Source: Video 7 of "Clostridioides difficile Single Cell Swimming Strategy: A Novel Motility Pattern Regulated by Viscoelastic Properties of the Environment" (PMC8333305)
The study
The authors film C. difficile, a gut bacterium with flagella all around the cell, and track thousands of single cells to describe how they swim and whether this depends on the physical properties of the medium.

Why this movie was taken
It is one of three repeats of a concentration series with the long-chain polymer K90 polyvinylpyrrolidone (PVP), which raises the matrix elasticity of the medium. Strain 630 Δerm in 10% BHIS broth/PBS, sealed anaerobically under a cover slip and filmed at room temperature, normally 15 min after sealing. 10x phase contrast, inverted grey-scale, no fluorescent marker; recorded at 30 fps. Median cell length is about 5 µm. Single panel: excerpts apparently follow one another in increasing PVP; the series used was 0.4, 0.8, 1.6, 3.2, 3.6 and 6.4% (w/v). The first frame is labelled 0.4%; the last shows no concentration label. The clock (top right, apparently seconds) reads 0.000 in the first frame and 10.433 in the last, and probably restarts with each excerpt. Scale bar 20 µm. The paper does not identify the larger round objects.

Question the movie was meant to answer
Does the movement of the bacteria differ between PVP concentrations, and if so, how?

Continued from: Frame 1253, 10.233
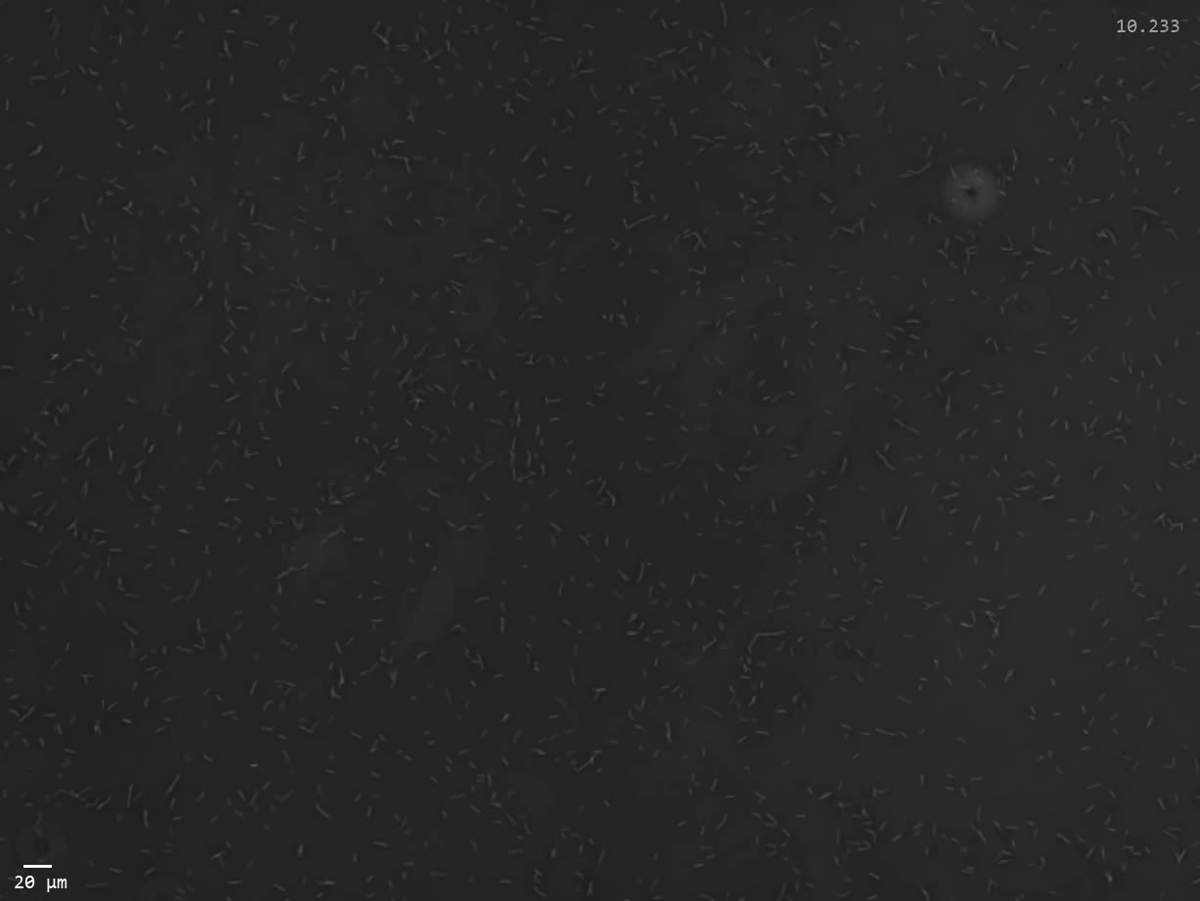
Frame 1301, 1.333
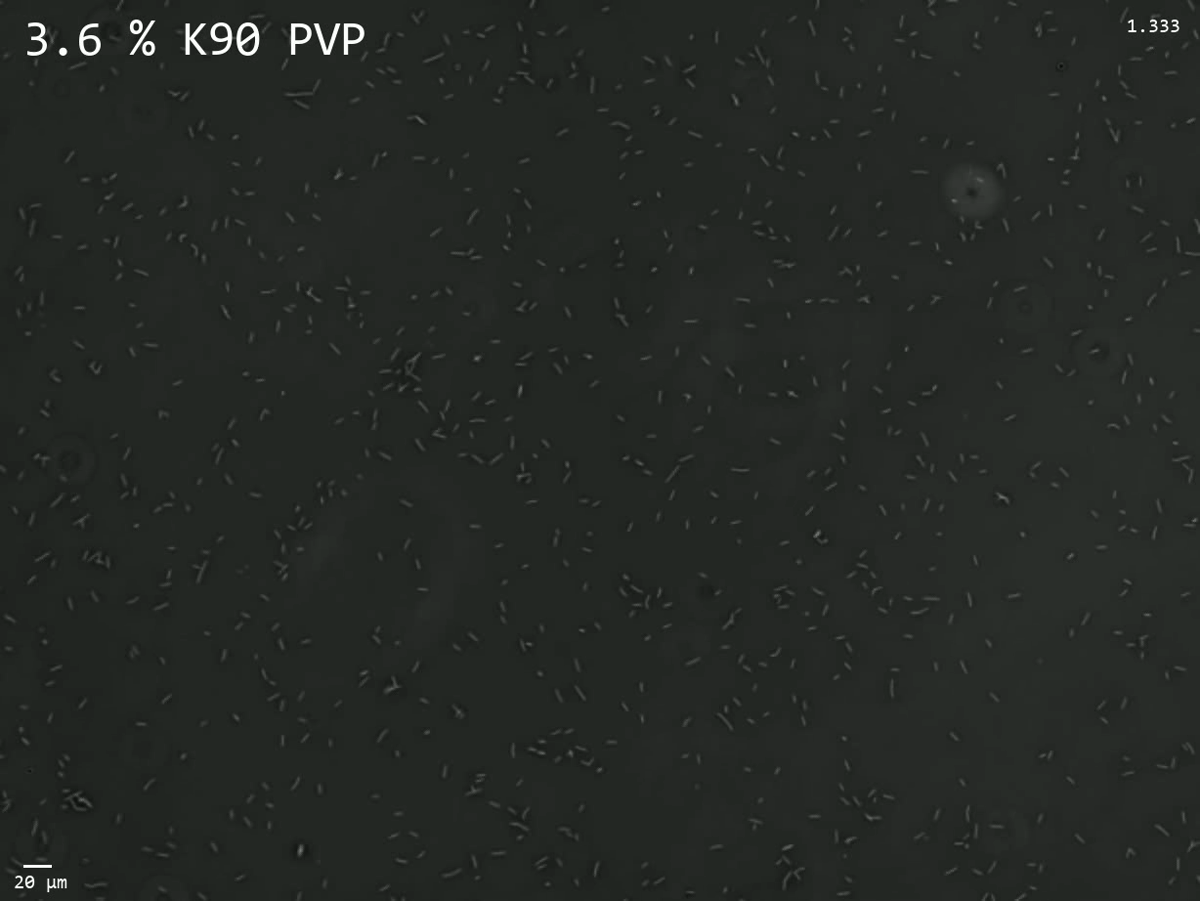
A fifth *C. difficile* population is now in view, and its label confirms 3.6% PVP. From the start it is split. Roughly two cells in five already run along their axis, many at about 8 µm/s and in differing directions, while about a third hardly move and the rest make short or returning moves. A row of rods, a bright cluster and the dark-rimmed bodies stay in place, so there is no sign of general flow. Brownian motion in so viscous a medium should give only tenths of a micrometre, so the larger shifts reflect flagellar thrust. The fan of rods left of centre changes in detail but survives, though swimmers at 10 µm/s would cover only about 13 µm in this time.

Long rods are slightly fewer than at 3.2%, which probably reflects the culture or chosen field, since minutes in polymer could hardly shorten cells. The dose rises only slightly, but entangled chains could make viscosity and elasticity climb more steeply. So far fewer cells run than at 3.2%, and those that do are slightly slower; with separate samples this could come from the cells as easily as from the medium.

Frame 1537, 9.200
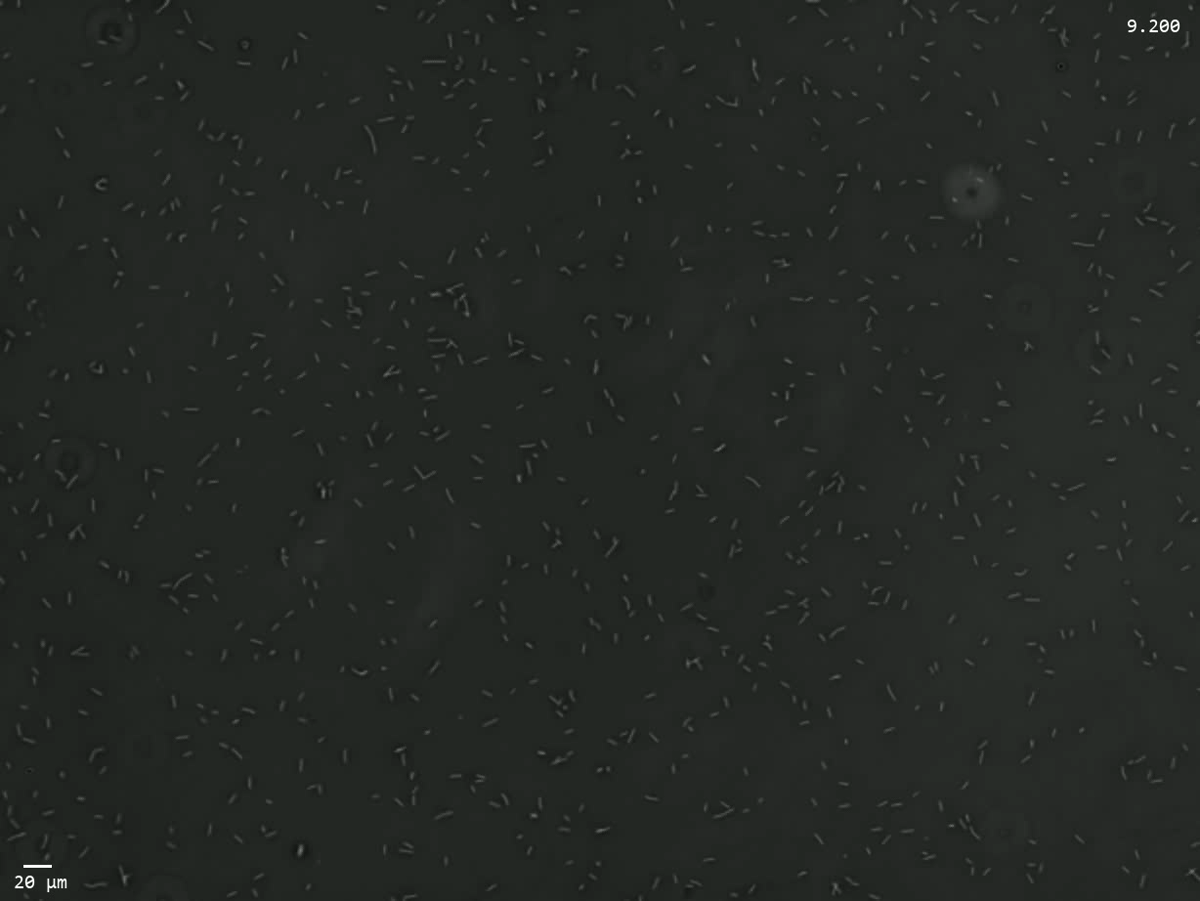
At 3.6% PVP, *C. difficile* remains a mixture of runners and stay-at-homes over 8 s. About 40 to 50% of cells run along their axis at roughly 8 µm/s on long, nearly straight or gently curved paths and, as at 3.2%, seldom reverse. A quarter to a third hardly move, and many of the others make short or returning moves. The runners stir the neighbourhoods: the fan left of centre, still recognisable at 2.7 s, loses its shape by about 4 s, and the bright cluster near the lower left corner is gone by the end. Groups form in no shared direction, while still cells and a compact body near the lower left keep their places, so flow is not responsible. Brownian motion here should carry a 5 µm rod about a micrometre at most in 8 s, so flagellar thrust drives the travel.

The slightly higher dose has therefore not stalled swimming, and short cells run well, though longer cells are more often among the runners. Compared with 3.2%, the clearest difference is that fewer cells run. Cells in the same medium behaving so differently points to variation between cells, in flagella, motors or attachment, as well as to the polymer.

A dark-rimmed body near the right edge fades while a ringed one appears at upper left; these may be objects moving through focus.

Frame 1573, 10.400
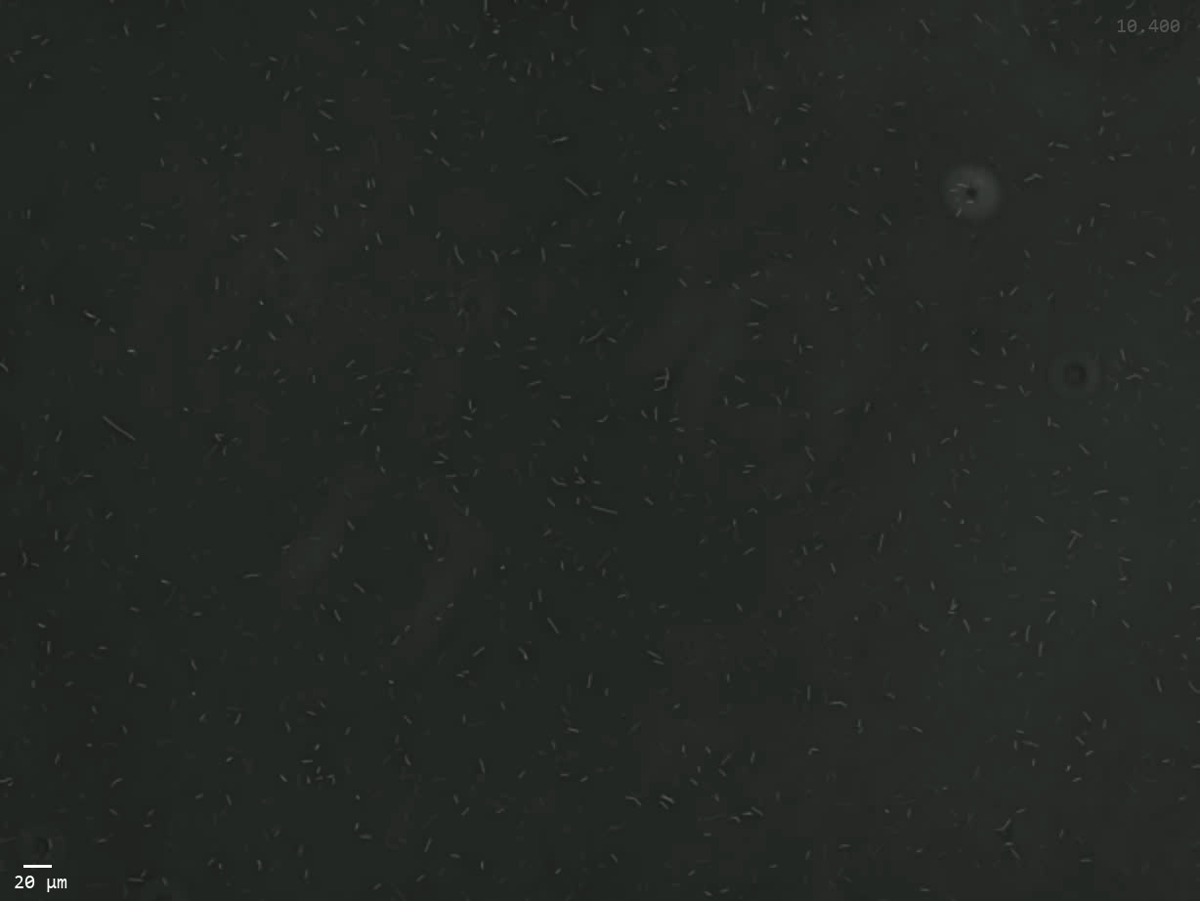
At 3.6% PVP, nearly half of the *C. difficile* rods keep running, in differing directions, until about 10 s, while others stay still and the ringed body at upper left holds its place. Many local groupings survive this interval of less than a second, but that does not signal slowing: the runners still make about 8 µm/s, as before, and cover only some 6 µm in this time. Shifts of that size exceed what Brownian motion should give in so viscous a medium, so flagellar thrust continues.

By 10.400 a sixth population, presumably in 6.4% PVP, has almost replaced them. It looks sparser and includes several long rods absent from the 3.6% field, so the apparent loss of cells is a change of sample, not death or dispersal.

At this dose the chains should be strongly entangled. In *E. coli*, motors under heavy load turn slowly near their maximum torque, so rising drag could now outweigh any gain in thrust or run persistence. Whether these cells slow remains to be seen.

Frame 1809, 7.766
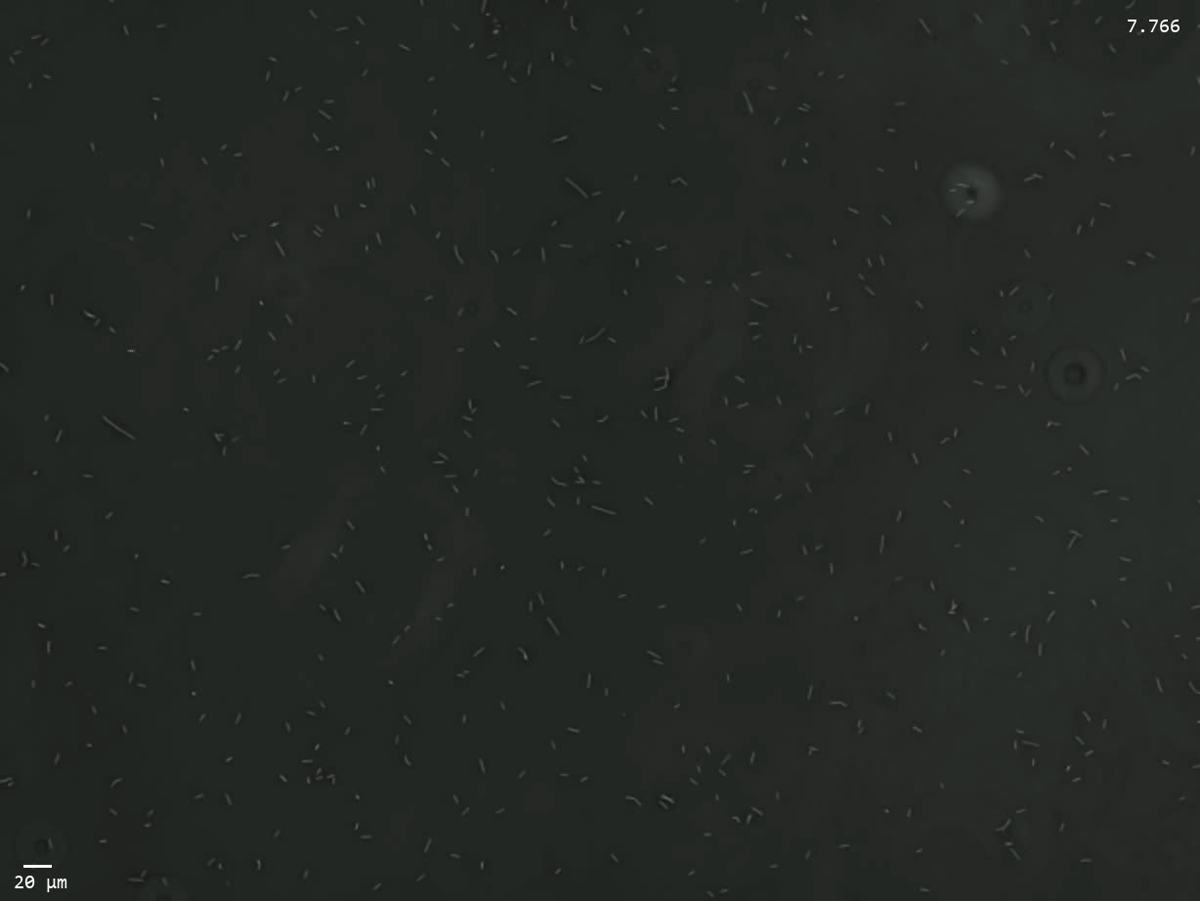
At 6.4% PVP, the *C. difficile* cells in this sample do not swim. From the label's appearance to 7.766 s, about 95% of rods stay within roughly a micrometre and keep their angle: the T-shaped pair, the fans and the long straight rods all remain as they were. The clock advances throughout, so this is not a held image. Cells shuttling back and forth, as at 0.8 and 1.6%, would show it over fractions of a second; virtually none does, so reversals are not hiding motion here.

Such a thick medium should also suppress Brownian motion to well below a body length. Motors working near maximum torque would turn slowly, but if drag rose only a few-fold, rods that ran at 10 µm/s in 3.2% should still creep several micrometres. So drag may rise much more steeply, the network may trap cells or keep flagella from bundling, or these particular cells may be inactive. The last is a serious possibility: in the two companion repeats of this series, many or most cells at this dose do swim. Whether the motors still turn is not visible.

In this movie, travel improves up to 3.2%, is shared by fewer cells at 3.6% and is absent at 6.4%, but the absence cannot be assigned to the polymer.

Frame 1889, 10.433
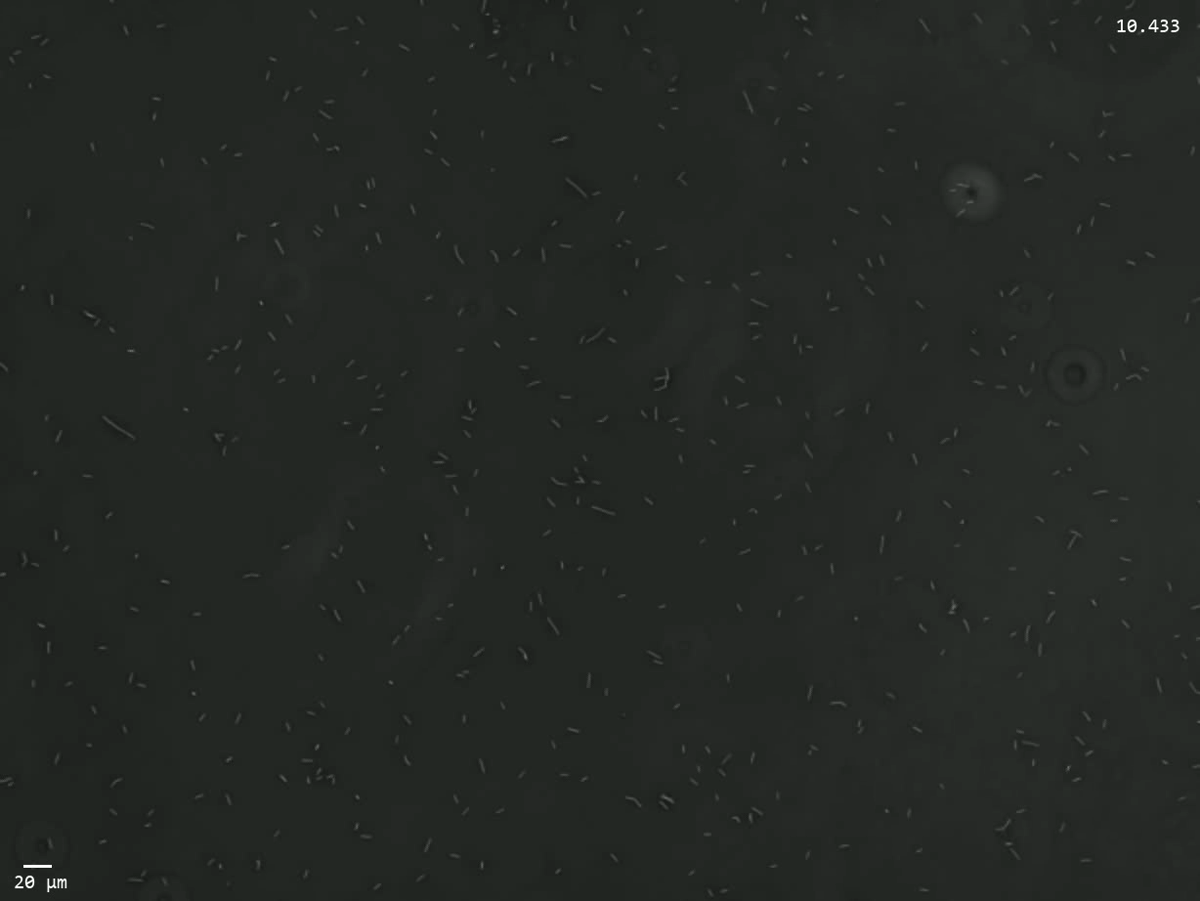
In 6.4% PVP, nearly all *C. difficile* cells stay where they are for another 2.7 s. The T-shaped pair, the fans and the long straight rods keep both place and angle. Only about one rod in twenty shifts by more than 2 µm over the whole excerpt, and none makes a clear run. In water, a free 5 µm rod would turn by tens of degrees in this time, so the medium is probably suppressing Brownian rotation; adhesion to the glass could add to it. These cells were never seen swimming, so nothing shows that the polymer stopped them, and cells at this dose do swim in the companion repeats.

Across the series, one change is steady: how long a cell keeps going in one direction. Mostly Brownian jitter at 0.4% gives way to rapid shuttling over 1 to 3 µm at 0.8%, longer strokes of about 5 µm with a few runs at 1.6%, and long runs with very few reversals in most cells at 3.2% and in nearly half at 3.6%. At 6.4% this sample is at rest. The polymer may hold the flagellar bundle in one working state for longer, but the movie cannot separate elasticity from viscosity, and each dose is also a different sample.

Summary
Each *C. difficile* rod carries flagella all around its body. Drag dominates at this scale, so a cell travels only while its motors give net thrust in one direction. Six separate samples were seen, each for about 10 s on its own clock.

At 0.4% PVP, about 96% of cells stayed within 5 µm over 6 s, mostly with Brownian jitter. At 0.8%, about half shuttled along their own axis at some 7 µm/s, reversing after about 1.5 µm and half a second. At 1.6%, strokes lengthened to about 5 µm and over a second, and one cell in seven ran on. At 3.2%, about four-fifths ran at 9 to 10 µm/s and hardly ever reversed; one long rod went 90 µm in 8 s. At 3.6%, 40 to 50% ran at about 8 µm/s, while a quarter to a third hardly moved. At 6.4%, almost no cell moved.

Thrust explains the strokes and runs: they followed the body axis, differed in direction and far exceeded expected diffusion. Flagella and motors were never visible.

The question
Yes. From 0.8 to 3.2% the main change is persistence. Cells already propel themselves at 0.8% but undo each step; at 1.6% they reverse less often, and at 3.2% most run on. Speed along the axis rises only from about 7 to 9 or 10 µm/s. At 3.6% the runs look similar but fewer cells make them.

The near-arrest at 6.4% belongs to this sample and cannot be blamed on dose. In the two companion repeats about a fifth and nine-tenths of the cells ran at 6.4%. Those repeats also show almost no net travel at 0.4 and 0.8% and more at 1.6%, but their running share at 3.2% varies from 40 to 90%. So the lengthening of runs up to the 3% range is repeatable, whereas the ranking of 3.2, 3.6 and 6.4% is not. The movie cannot separate elasticity from viscosity, and reversals faster than several per second would be missed. Dissolve frames such as 10.300 and 10.233 mix two doses and say nothing about movement.

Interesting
Reversal without turning round seems to be what the polymer changes. Even a 27 µm rod at 0.8% and a 50 µm filament at 1.6% slid forward and back along their length, so flagella along a long body must switch together or act as opposing end bundles. In *E. coli*, polymer viscosity suppresses tumbles, while elasticity reduces wobble and raises speed (PMC4938119). Confidence in the pattern is high, in the mechanism low. Label the flagella, film faster, and compare a less elastic medium of equal viscosity.

At 3.2 and 3.6%, stationary rods lay beside swimmers. They may be stuck, or lack flagella or active motors. *C. difficile* can switch flagellar expression by inverting DNA, but the inverse orientation was not detected in 630 Δerm (PMC5386303), so that explanation is weak here. I am confident of the mixture, not its cause. Track cells in passivated chambers with a flagellar reporter.

Why the 6.4% sample stood still is open. Drag or trapping alone fits poorly with the swimming repeats; inactive cells, oxygen leakage or a mixing error are possible. Confidence is low. Dilute the same sample to see whether swimming returns, and measure its rheology.

